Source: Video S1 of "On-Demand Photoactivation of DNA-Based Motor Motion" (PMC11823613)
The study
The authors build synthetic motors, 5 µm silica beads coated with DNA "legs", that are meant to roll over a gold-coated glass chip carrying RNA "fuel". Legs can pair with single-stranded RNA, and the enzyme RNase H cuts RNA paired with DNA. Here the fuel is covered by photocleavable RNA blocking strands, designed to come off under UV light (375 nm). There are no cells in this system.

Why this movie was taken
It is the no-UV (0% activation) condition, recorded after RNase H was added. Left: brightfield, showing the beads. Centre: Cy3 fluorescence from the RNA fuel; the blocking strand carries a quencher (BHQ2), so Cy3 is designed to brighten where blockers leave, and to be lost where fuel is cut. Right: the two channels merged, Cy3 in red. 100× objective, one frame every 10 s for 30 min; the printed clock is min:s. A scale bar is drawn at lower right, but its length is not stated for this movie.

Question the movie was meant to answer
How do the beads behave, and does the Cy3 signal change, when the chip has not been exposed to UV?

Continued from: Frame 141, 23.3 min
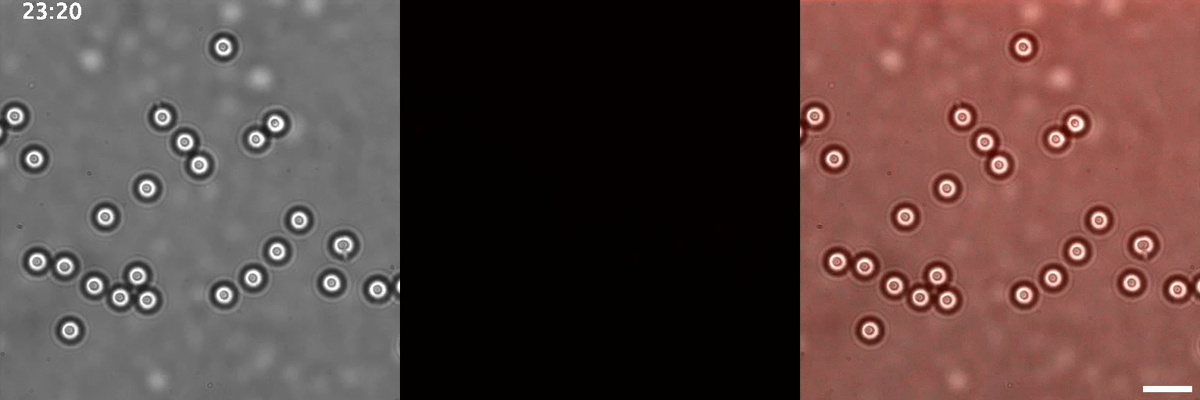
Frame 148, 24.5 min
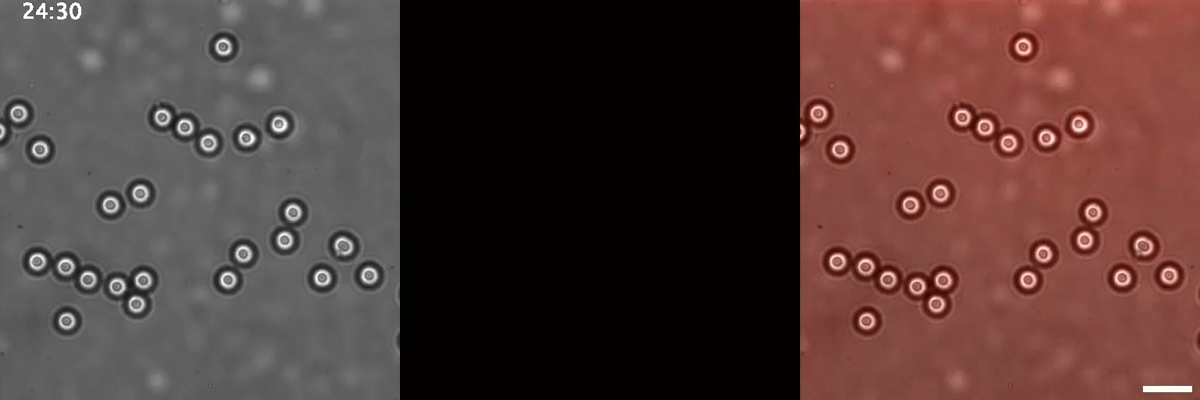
The mobile beads still behave passively, but over these 70 s they share a drift on top of their thermal wandering. About fourteen of them shift toward the side where the topmost bead sits, and only about three clearly go the other way; the average is 1.7 µm. Half of that comes in a single 10-s step just before 23.5 min. The topmost bead, the rightmost bead and the left-hand pair do not share it, so the stage did not cause it. A brief push of fluid best explains the sudden step; a slight chip tilt could add a steadier drift, as bead weight pulls downhill. Independent motors would roll in unrelated directions.

The farthest mover, in the lower right-hand chain, covers about one diameter (5.4 µm), more than typical free diffusion but plausible with added drift. The bead that left the upper pair returns to its fixed partner by 24.0 min, with its newer neighbour beside it, and both then slow, perhaps blocked by the held bead. The upper-right pair parts after 24.0 min.

Cy3 stays dark, giving no evidence of unblocking or cutting.

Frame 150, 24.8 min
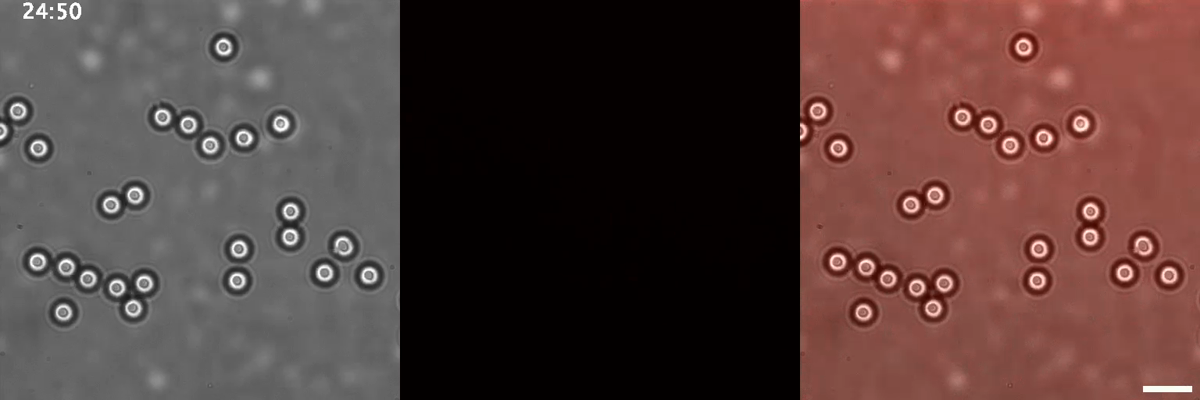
The beads are back to unshared, thermal-looking wandering, and nothing here suggests rolling on fuel. The lower bead of the central pair goes farthest, about 0.4 diameter (1.9 µm) in two similar sideways steps, while its upper partner moves one way and then back. The lowest bead on the left hardly moves for 10 s, then shifts just as far in a single step. Free diffusion near the chip gives about this much in 20 s. Roughly as many beads now move away from the topmost bead's side as toward it, so the drift at 24.5 min has probably faded, though 20 s could hide a weak one.

In the pair above the lower-left chain, the right bead closes onto its still neighbour. In the right-hand chain, the two beads released earlier meet, and one slides round the other, so the contact is not rigid.

The topmost bead and left-hand pair remain held, and the rightmost bead's speck has moved to lower left, again fitting swivelling if attached. Cy3 stays dark, giving no evidence that blockers have left.

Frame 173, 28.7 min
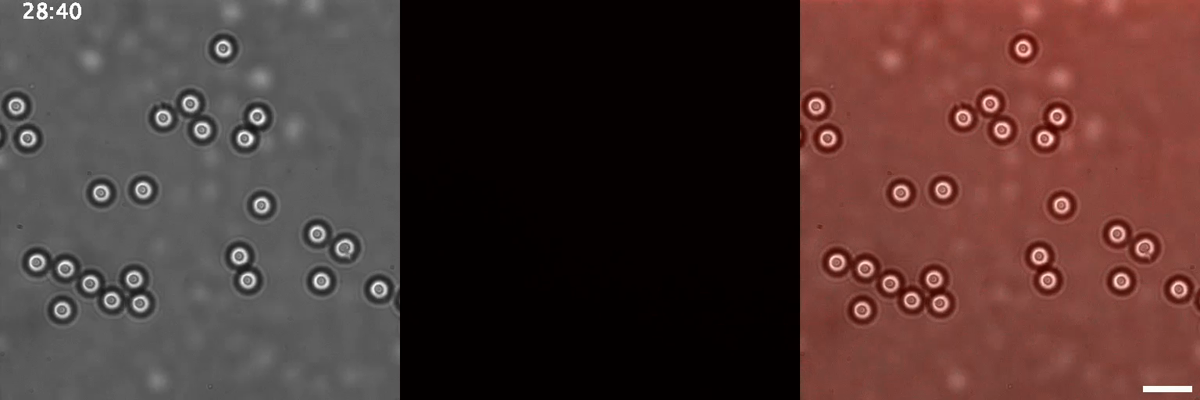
The beads are still diffusing beside held ones, without a run that requires a motor. The lower bead of the lower central pair moves away from its partner by about 0.8 diameter by 26.2 min, then returns to touch it. The bead below and left of the rightmost one goes one way, swings back, then reverses again. Such reversals fit free wandering, though a motor turning away from spent fuel could also double back.

The farthest movers are the two beads of the right-hand chain that had been held and came loose near 22–23 min. They split after 26.2 min and go opposite ways by just over one diameter each (about 6 µm in 230 s), near the free-diffusion range and not attributable to flow. Their release thus looks complete: both now wander as widely as beads never seen held. One ends almost against the rightmost bead, which barely moves.

The topmost bead, the upper pair's fixed bead and the two end beads of the lower-left chain stay put, while the touching pair above that chain opens, mostly after 28.0 min. Surface holding thus persists for some beads while bead–bead contacts do not.

Cy3 stays dark, giving no evidence of unblocking or cutting.

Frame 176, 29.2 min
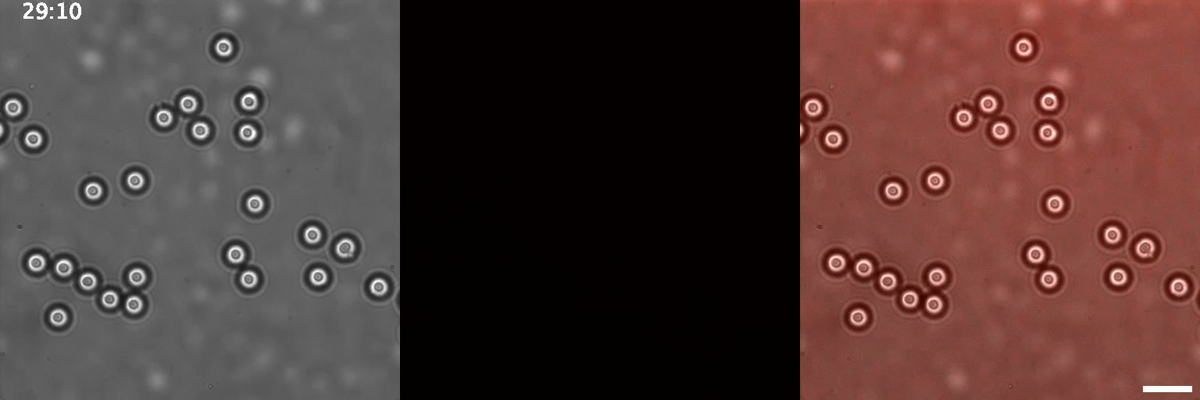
The beads are still moving passively beside held ones, and these 30 s again hint at a weak shared drift rather than rolling on fuel. About a dozen mobile beads, including the two beads above the lower-left chain, shift toward the left-hand edge, and only about three go the other way. The topmost bead, the rightmost bead and the end of the lower-left chain stay put, so the stage did not move. A slight flow or chip tilt could explain this, although chance is possible over so short a time.

The upper bead of the upper-right pair goes farthest, about 0.65 diameter (3.3 µm), above typical free diffusion but ordinary as the largest move among about 25 beads. It parts from its partner by 29.0 min. At the right end of the lower-left chain, one contact closes while others open, again without lasting adhesion.

The rightmost bead's speck stays at lower right, so no new rocking shows. Cy3 stays dark, giving no evidence that blockers have left or fuel has been cut.

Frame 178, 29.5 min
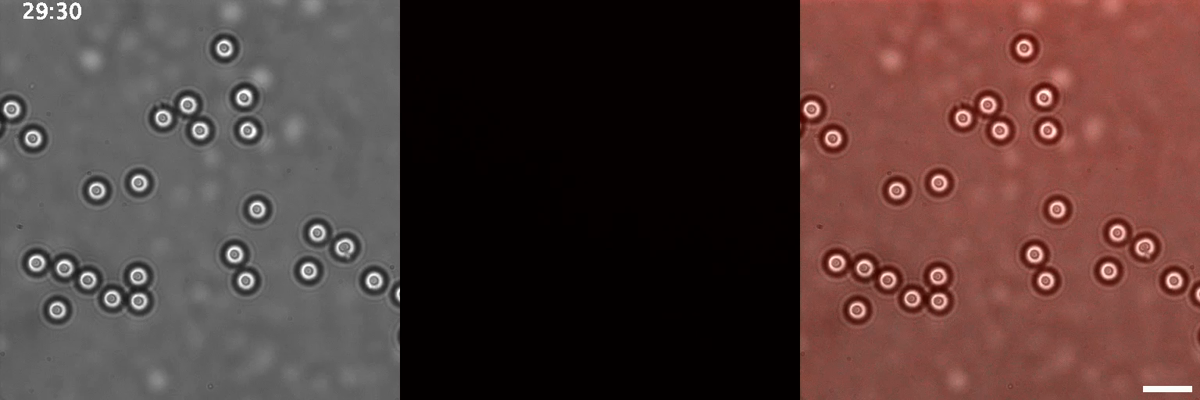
The beads are still wandering thermally beside held ones, and the weak shared drift hinted at by 29.2 min does not persist. The two beads above the lower-left chain now head right instead of left, the upper bead of the upper-right pair heads left, and the bead below and left of the rightmost one goes up and left. That last bead goes farthest, about 0.45 diameter (2.4 µm) and mostly in the first 10 s, ordinary for the largest move among about 20 free beads near the chip.

Reversals continue: the lowest bead on the left steps about a third of a diameter and then swings back sideways, and the upper bead of the lower central pair goes out and returns. Both are what free diffusion gives, although so short a reversal would not exclude a motor.

The topmost bead, the rightmost bead and the left end of the chain stay held. The rightmost bead's speck shifts little, so its swivelling is slight here. Cy3 stays dark, so near the end of the recording there is still no evidence of unblocking or cutting without UV.

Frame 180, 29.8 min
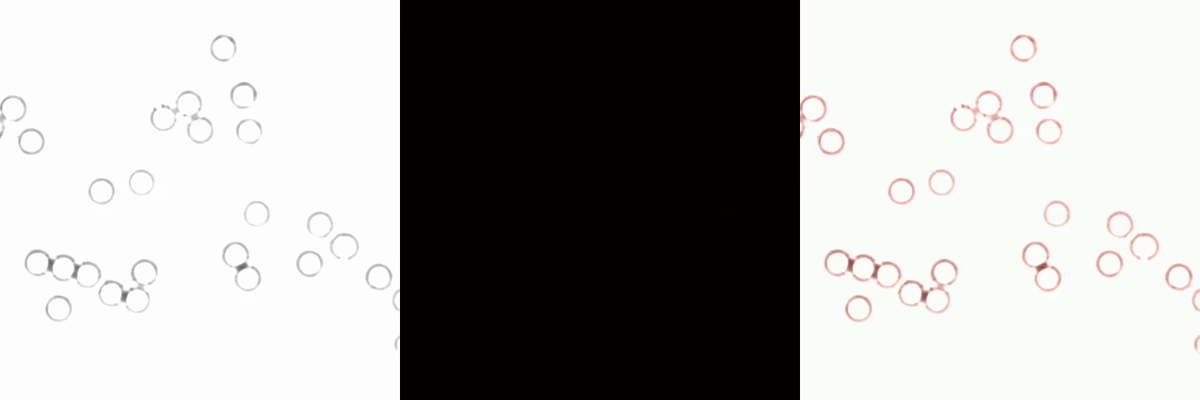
The beads are still wandering thermally beside held ones, with no fuel-driven rolling in these 20 s. The bead just left of the rightmost one and the bead below it go farthest, each ending about a third of a diameter (1.5 µm) up, ordinary for free diffusion near the chip. The lower one jumps up in the first 10 s, then swings partly back. The upper bead of the upper-right pair steps left and largely returns.

The topmost bead, the left bead of the upper group and the rightmost bead stay held. The last shows no clear rocking.

Dark bridges between close beads are overlapping halos in the suddenly saturated brightfield, not new bonds. Cy3 stays dark through that jump, so the white merge reports no unblocking. Near the end of the recording, this fits blockers holding without UV, but RNase H activity and the source of the sticking remain untested here.

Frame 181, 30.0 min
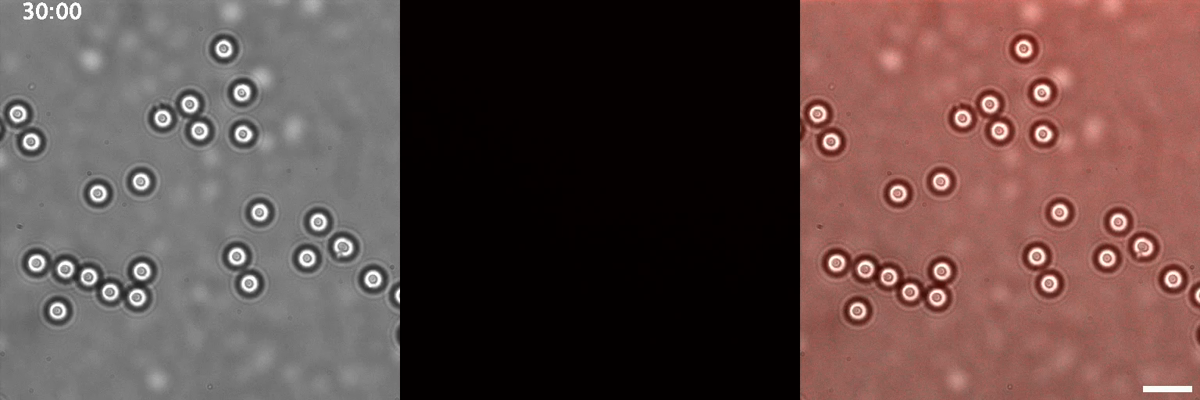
The beads end the recording as they began, wandering thermally beside held ones. In these last 10 s a left-edge bead goes farthest, about 0.3 diameter (1.5 µm). The lower bead of the upper-right pair moves about a quarter diameter (1.2 µm) away from its partner, and the right-hand bead nearest the edge moves about as far. Free diffusion near the chip gives steps like these, without enzyme-driven rolling. The topmost bead, the left bead of the upper group, the rightmost bead and the end of the lower-left chain stay held.

The lower central pair opens slightly and its dark bridge vanishes as the brightfield recovers, supporting overlapping halos rather than a bond.

Cy3 has shown no lasting brightening or tracks over 30 min, so the no-UV movie fits blockers keeping the fuel locked. It cannot prove this alone: a dark channel could hide slight cutting, and inactive RNase H or sparse fuel would also give no rolling. A UV-exposed chip with the same enzyme and fuel would help separate these.

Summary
The synthetic motor is meant to work by burnt-bridge rolling: DNA legs pair with RNA fuel, RNase H cuts the paired RNA, and the freed legs bind fresh fuel ahead. Here RNA blockers, not released by UV, should deny the legs their fuel.

Throughout the 30 min, most beads wandered by diffusion, typically 0.8 µm in 10 s and 3 µm in 230 s, somewhat less than ideal free diffusion beside a wall. Their contacts formed and broke (8.2, 11.5, 23.3 min). A weak shared drift ran through the movie, about 7 µm in 30 min toward the topmost bead's side, with a sharp push near 23.5 min. Opposing moves in single intervals therefore did not rule it out; a chip tilt of roughly 0.1° or a slow flow could explain it.

A minority was held: the topmost and rightmost beads and the left-hand pair throughout, and a central bead until about 22.3 min. Others switched. One upper bead was caught by about 10 min and another bead at 16.7 min; the second came loose near 22.8 min. The held beads creep about 1.5 µm together with specks on the chip, so the stage drifted and these beads are fixed to the glass.

Cy3 stayed dark, without lasting patches, tracks or trend.

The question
Without UV, the beads diffuse or stay held; none shows convincing sustained rolling, and Cy3 shows no detectable change. The 0.0, 11.3, 18.7, 24.8 and 30.0 min frames show rearranged mobile beads beside held ones and a dark Cy3 panel.

Distance and reversals alone do not exclude motors. In the companion 100% UV movie, beads cover similar distances over minutes and leave tangled tracks, but jitter less from frame to frame (0.5 against 0.8 µm in 10 s). Successive 30-s moves there tend slightly to agree in direction, whereas here they tend to reverse. In that movie Cy3 brightens strongly and dark depletion tracks appear, so the assay can report both unblocking and cutting. That favours intact blockers here. It does not prove that RNase H was active on this chip, and so dark a channel could hide small changes.

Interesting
1. Holding is switchable. Two beads were caught and two released, and the second release came as the first freed bead drew near. RNase H cutting a few leaky leg–fuel bonds or weak nonspecific sticking could do this. Confident of the switches, unsure of the cause. Test: compare hold times with and without RNase H, and with non-matching legs.

2. Holds differ in stiffness. The rightmost bead's rim speck makes a full turn by about 11 min while the bead stays in place, so it probably swivels on a small contact. The upper bead stopped travelling by about 10 min, kept swivelling, then locked at one angle from 15.0 min, as if contacts accumulated. Fairly confident, if the marks are attached. Test: label bead surfaces and vary salt or leg density.

3. By 24.8 min a chain of near-touching beads extends from the held left-end bead, and most of it remains at 30.0 min. Held beads and a weak drift might gather neighbours; slow diffusion could suffice. Low confidence. Test: level or tilt the chip and compare contact lifetimes with simulations.

